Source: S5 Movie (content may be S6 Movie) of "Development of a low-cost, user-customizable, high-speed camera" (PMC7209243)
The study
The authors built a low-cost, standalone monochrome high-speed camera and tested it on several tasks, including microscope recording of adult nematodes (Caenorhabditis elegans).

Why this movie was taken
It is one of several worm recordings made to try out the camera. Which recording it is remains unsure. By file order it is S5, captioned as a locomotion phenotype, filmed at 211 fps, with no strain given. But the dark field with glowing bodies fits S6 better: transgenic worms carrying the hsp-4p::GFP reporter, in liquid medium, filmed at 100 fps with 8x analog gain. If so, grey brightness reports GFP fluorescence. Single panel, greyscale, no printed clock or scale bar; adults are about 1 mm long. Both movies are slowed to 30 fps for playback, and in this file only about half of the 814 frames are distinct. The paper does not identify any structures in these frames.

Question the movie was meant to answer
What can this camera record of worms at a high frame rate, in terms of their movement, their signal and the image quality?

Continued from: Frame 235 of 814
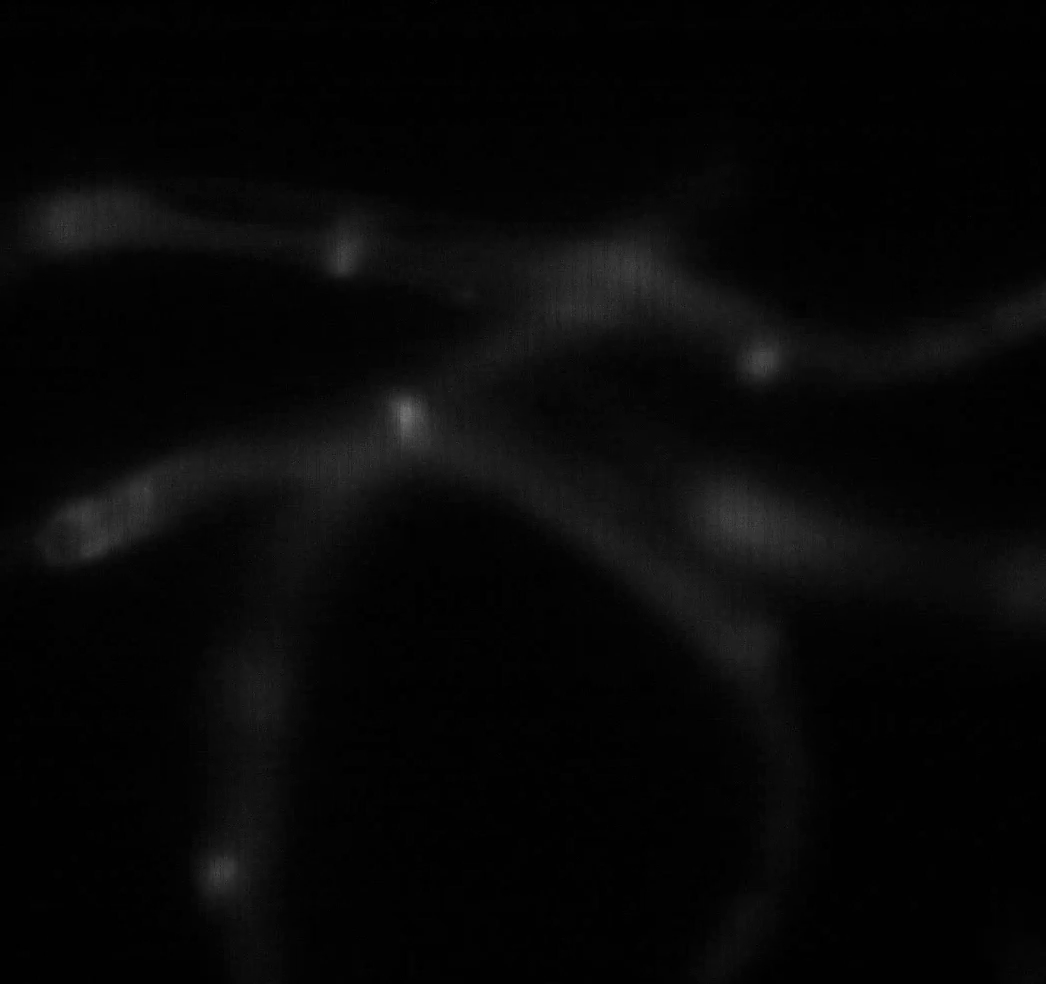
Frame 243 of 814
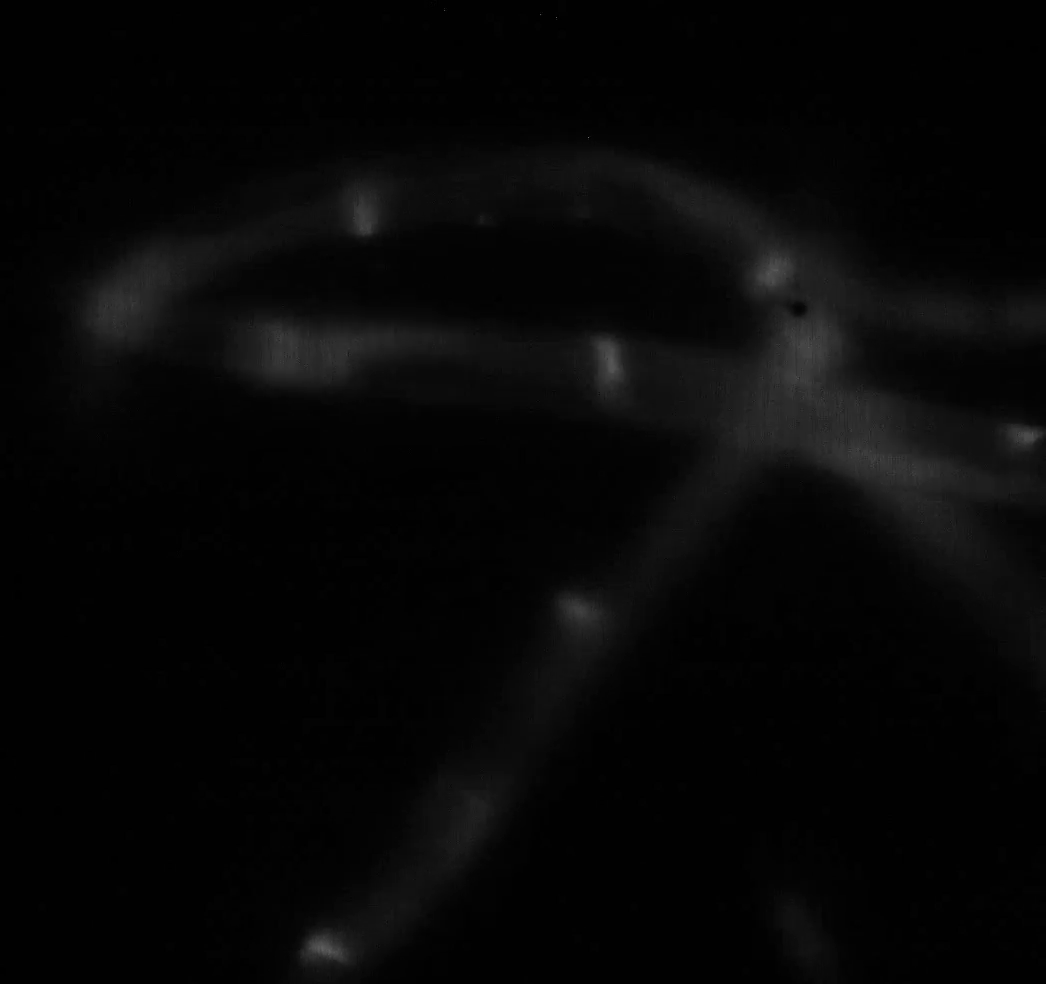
The in-focus worm drives its fifth stroke backward from the head. Its head end turns inward as the arch deepens, and the bend reversal, which sat around the rear spot, moves beyond it into the tail. Spotted-flank muscle is probably now shortening through the midbody too. Besides the known speck, a fainter one shows near midway between the spots, a better vulva candidate if it is real.

The crossing worm unbends, straightening its front and lifting its rear spot, while its body slides tailward by nearly half the spot spacing. The in-focus worm shifts far less along its length, arguing against stage movement; flow, a push from neighbours or backward thrust could contribute. The slide is abrupt midway, so uneven frame timing may exaggerate its speed.

The third worm straightens into a diagonal: its glowing end, probably its head, overlies the in-focus worm's rear, and two spots trail behind it toward the tail. Its front spot becomes visible as it slides out from behind the crossing worm, so that brightening again reflects overlap.

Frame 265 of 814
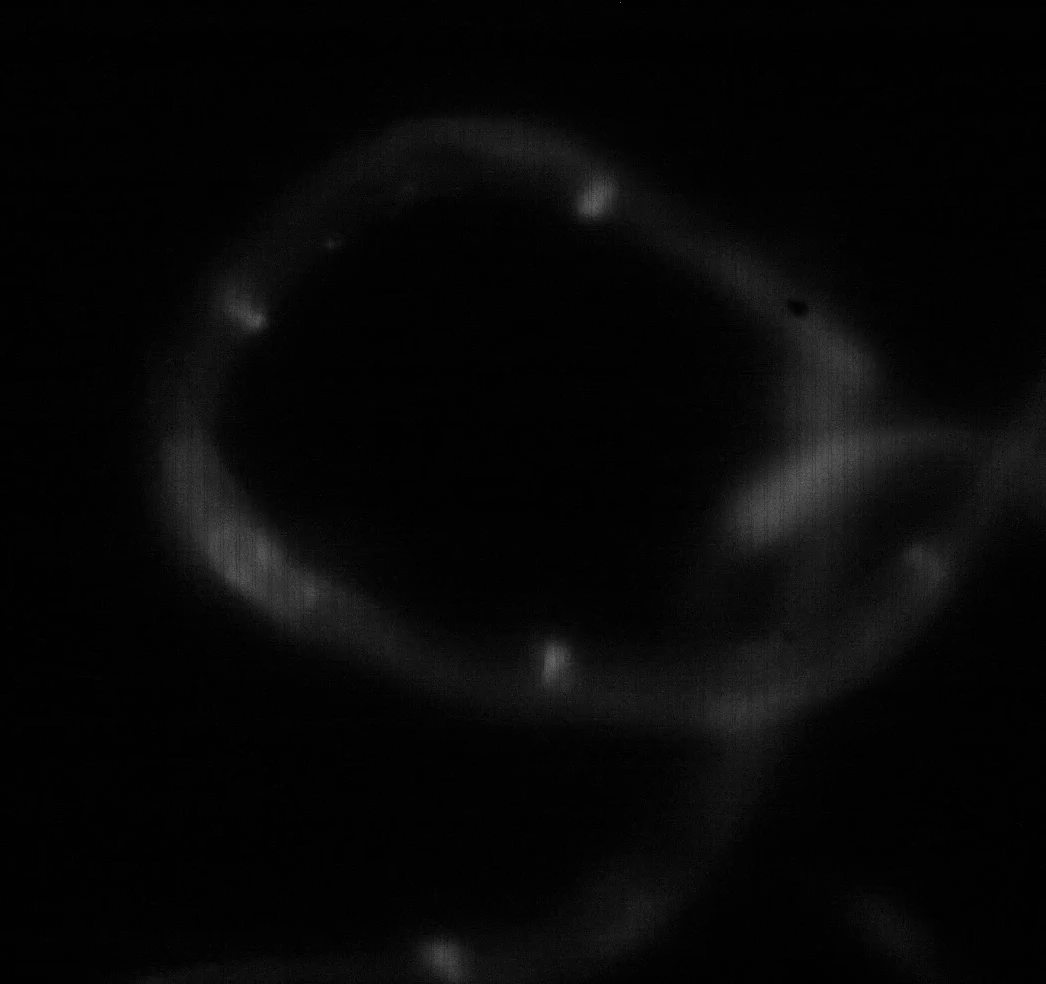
The in-focus worm completes its fifth stroke, carrying the bend into its tail. Its front curls inward as its rear spot moves headward; the tail then folds to the same side, making a deep C. Spotted-flank muscle is probably shortened along most of its length. No head reversal appears, as expected only about 15 to 20 distinct frames after the last. The fainter midway speck travels with the body, so it is probably real; if it marks the vulva, the spotted flank is ventral.

The crossing worm bends toward its spotted flank too, most clearly from midbody back, so two animals form the apparent ring. The third worm arches toward its own spotted flank, its front spot passing under the crossing worm. These matching phases may be coincidence or aided by fluid and contact; the earlier lags favour separate rhythms.

Another glowing end, perhaps the earlier neighbour, thrusts over the third worm's front and turns down. A dim tip ahead of it suggests a head, and its brief brightening fits overlap.

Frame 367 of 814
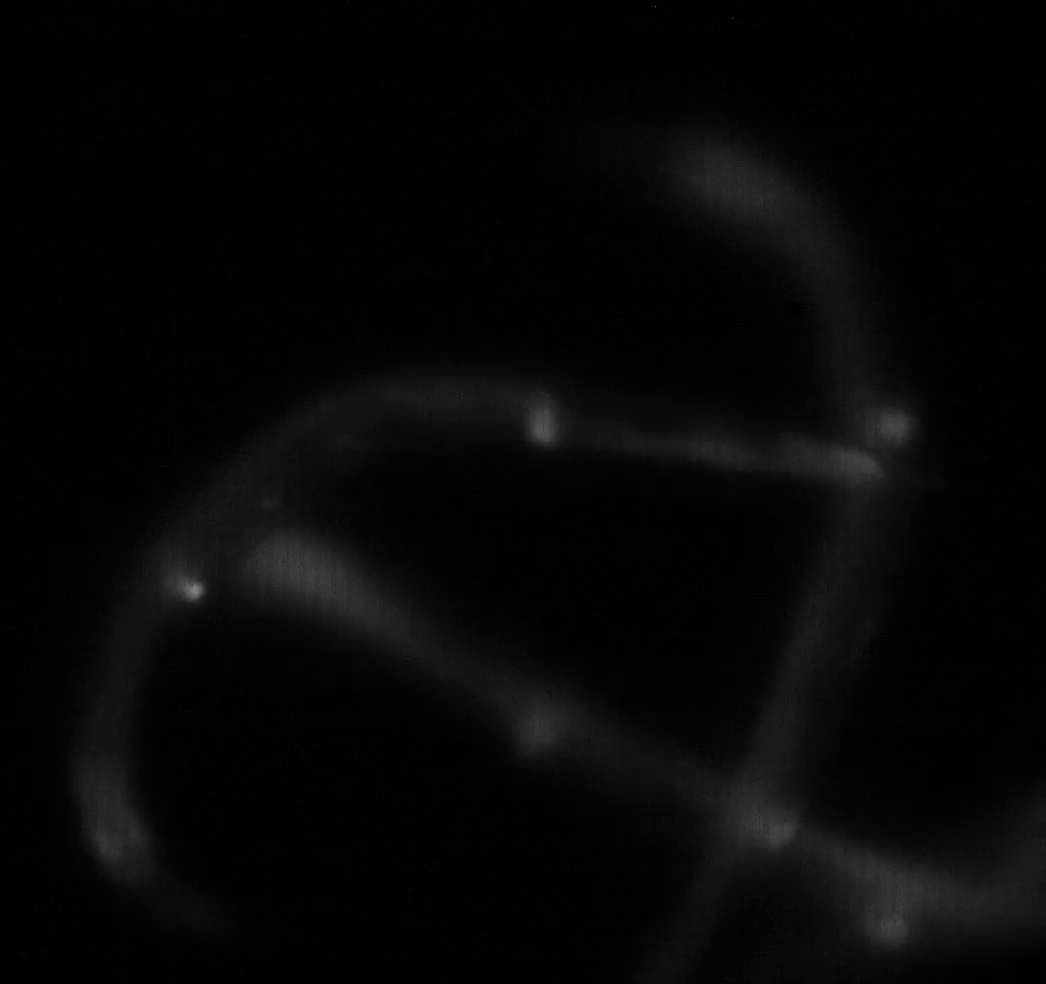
The in-focus worm unwinds its deep C, bends briefly the other way and re-enters a bend toward its spotted flank. Its front straightens out of the ring first while its tail is still hooked, then the midbody bows away from the spotted flank. The tail follows more than halfway through the interval but stays turned away for only about 15 distinct frames before the arch toward the spotted flank returns. The tail thus turns inward about 56 distinct frames after it last did so, near 0.55 s at 100 fps, so the motor circuit is roughly keeping its earlier cycle, although the head leaves view midway and its reversal is unseen. Spotted-flank muscle has presumably relaxed and begun to shorten again, and the cycle again favours the bend toward that flank.

The ring was only a crossing of bodies: what is probably the crossing worm's head sweeps to the opposite side, though blur makes this identity tentative. The worm that thrust in turns its head down and then up, and finishes extended farther into the group, suggesting net forward progress.

The in-focus worm's rear glow now stops bluntly before a faint tail tip, while a dim tip precedes its front glow, strengthening the intestinal reading; either GFP or autofluorescence could produce it.

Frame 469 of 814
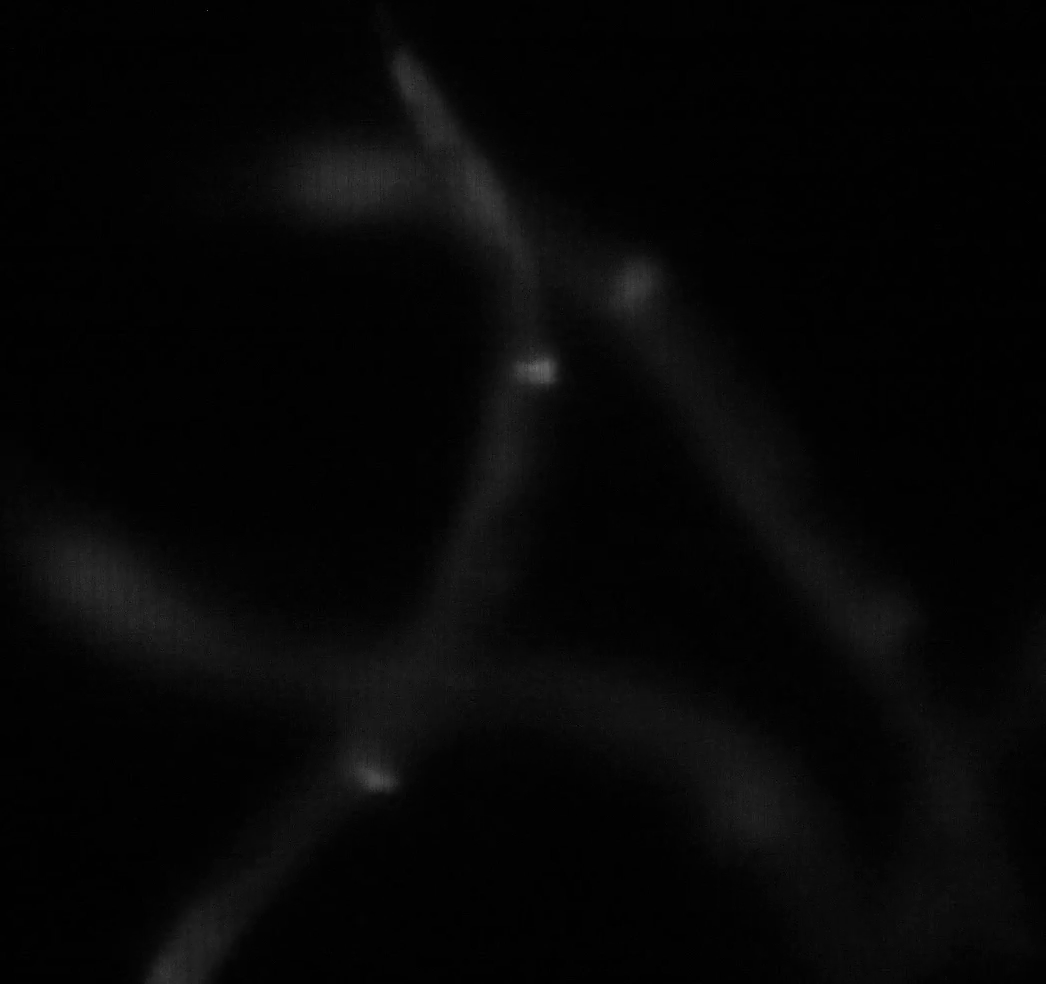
The in-focus worm first deepens its bend toward the spotted flank, curling into a nearly closed C about a third of the way through the interval, then drives the opposite bend backward from its head. The front straightens while the tail is still hooked, giving an S; the tail uncurls next, and the whole body ends arched with the spotted flank outside. Spotted-flank muscle has presumably relaxed from head to tail as the opposite side shortened, and this order again supports the head assignment.

The tail held its bend toward the spotted flank for about 47 distinct frames, its longest yet, and its successive outward turns are some 62 distinct frames apart. At 100 fps that is a little over 0.6 s, so the cycle has lengthened modestly, mainly through the inward half, unless frame timing is uneven.

Two blurred neighbours also reverse their bends, briefly running almost parallel, but their crossing leaves identities and any coupling uncertain. The rear spot's transient flare coincides with a neighbour's glowing end passing over it, so it reflects overlap, not GFP induction.

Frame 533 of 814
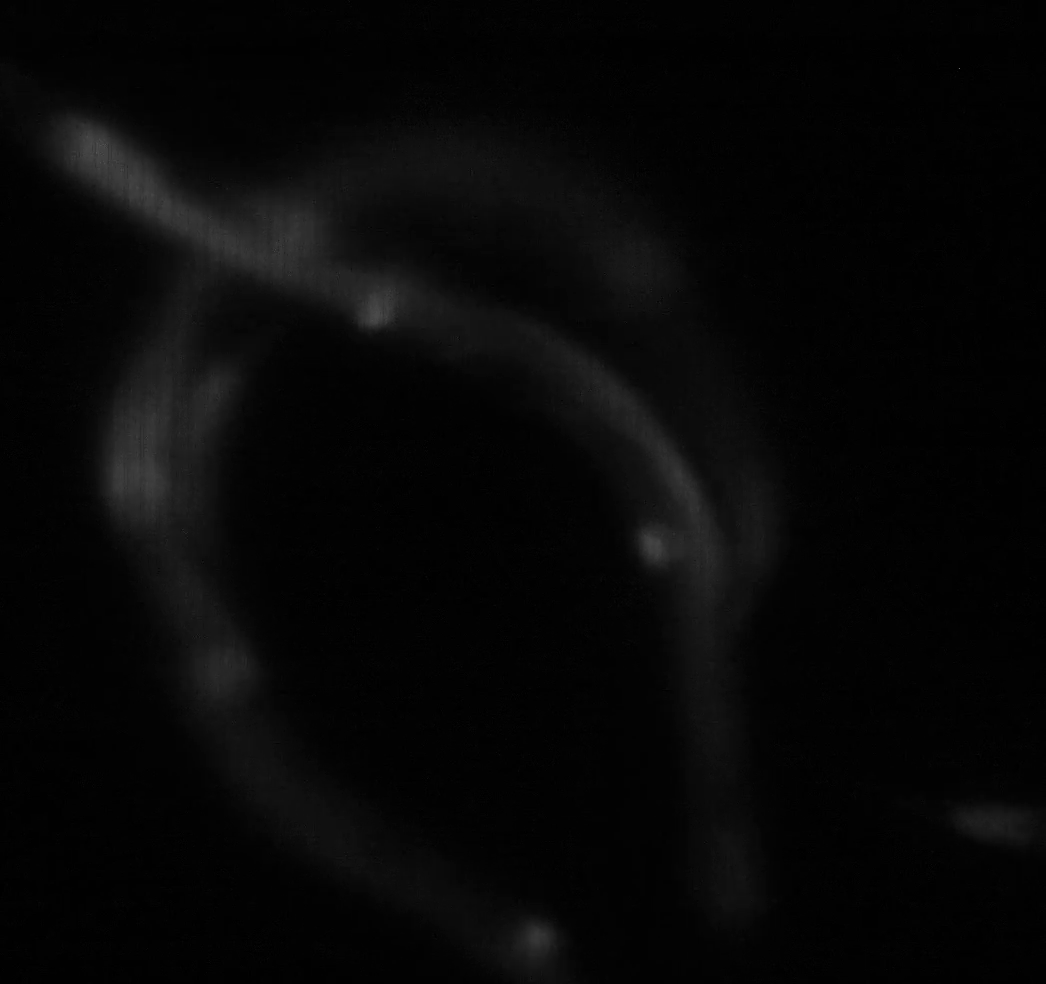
The in-focus worm sends a new bend toward its spotted flank from head to tail. The bend appears first behind the blunt glow, while the tail keeps its old curve; the body then closes into a broad C, and the front opens again while the rear remains arched. Spotted-flank muscle has presumably shortened and begun releasing in that order. Late in the interval the worm slides head-first along its curve with its slender tail trailing, good evidence for forward swimming, though flow may add to it. Both specks return, one near midway and one by the front spot, supporting their being fixed body structures.

One neighbour reverses from a C with its spotted flank outside to one with it inside, then starts the opposite bend at its head. Another arches deeply, also advancing head-first. As these two gain focus, their blunt glows sharpen with brighter margins, again fitting intestine behind pharynx. The in-focus worm then blurs and dims; about 32 distinct frames (0.32 s at 100 fps) is too brief for GFP turnover.

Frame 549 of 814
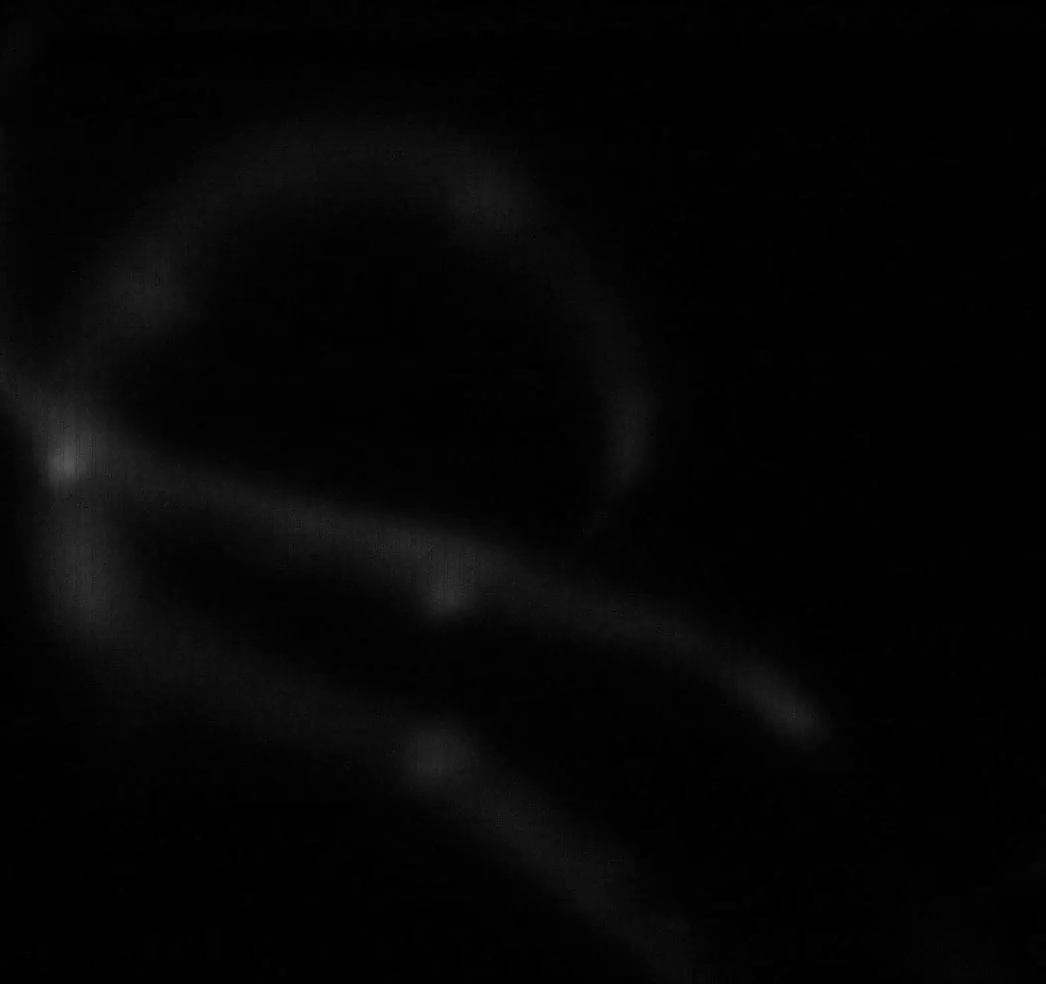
The sharpest neighbour, the worm whose head points out of the group, carries a stroke backward into its tail. Its front was already bent away from the spotted flank. The midbody now flattens while the tail unfolds outward and keeps only a slight old bend near its end. Spotted-flank muscle is presumably releasing from midbody to tail as opposing muscle takes over. The animal also slides head-first, its rear spot moving about half the spot spacing. About 8 distinct frames (0.08 s at 100 fps) seems too short for thrust alone, so straightening, flow or uneven frame timing probably contributes.

The blurred arched worm, the neighbour that curled in the last interval, holds its C and slips headward with its slender tail trailing. The formerly in-focus worm is the lower body: it continues away to the opposite side with its head already out of view, while its rear passes under the arched worm's head, which makes the apparent sharp turn there. Animals moving head-first in different directions argue against stage drift. The sharp worm's front spot brightens over the crossing while its body blurs, fitting overlap and defocus rather than GFP change.

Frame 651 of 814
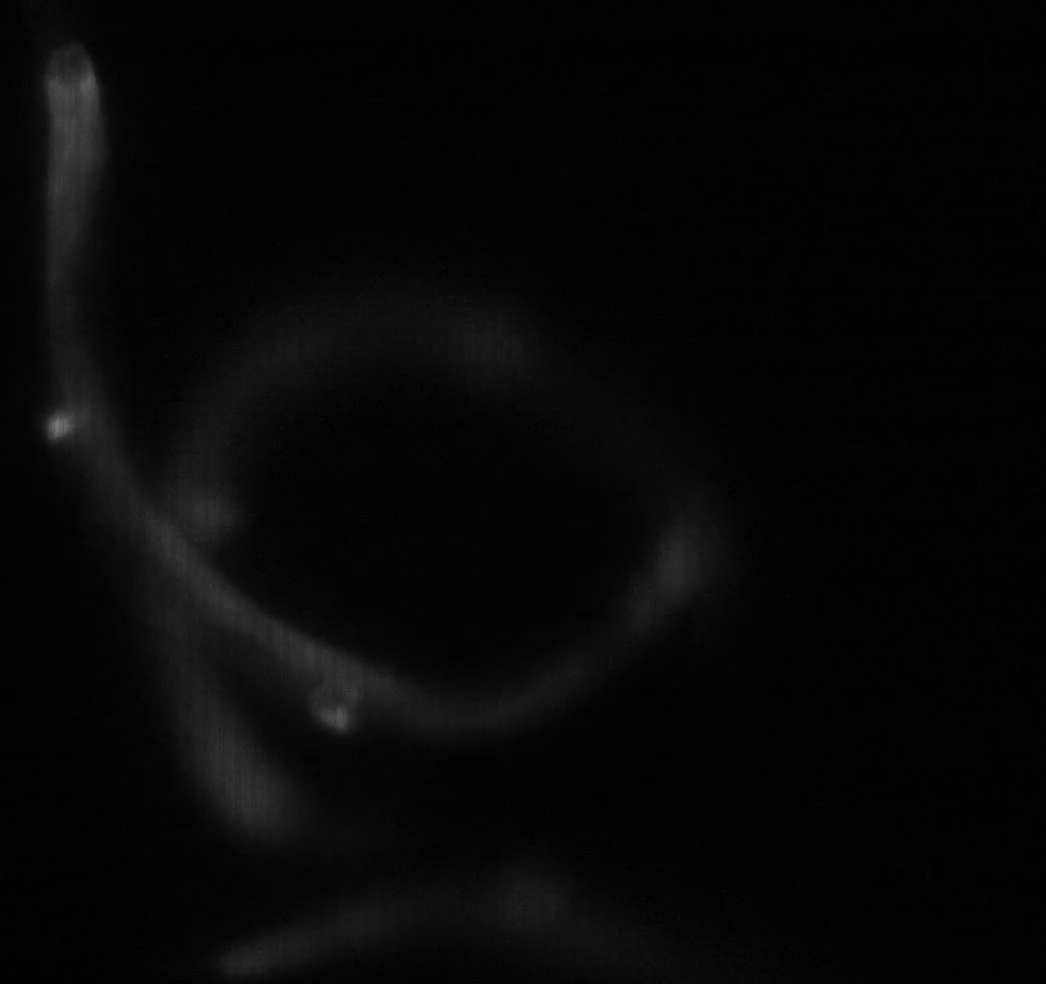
The sharpest worm runs through about one full swim cycle. It first bows into a U with its spotted flank outside; its front then straightens while only the tail keeps that bend. Next it arches with the spotted flank inside, and finally bows outward again, ending with its front straight and rear curved. Spotted-flank muscle has presumably shortened and released once. Its tail spends about 20 distinct frames bent away, about 17 toward the spotted flank, then away again, so its half-strokes are nearly equal. Matching postures recur about 38 distinct frames apart, near 0.4 s at 100 fps. The earlier in-focus worm was slower, at 53 to 65, and lingered in the bend toward its spotted flank, so the two animals differ in both rate and symmetry.

The crossing worm reverses and returns to its arch at a similar pace, so the ring is again two bodies, its brightest edge where their rears overlap. Another worm's rear swings past below, tail trailing; it is probably the animal that left head-first.

In focus, the sharp worm's rear spot is a dim rounded pocket with one bright part, bulging beside the gut band. That suits a sac-like spermatheca better than a patch of intestine, without proving it.

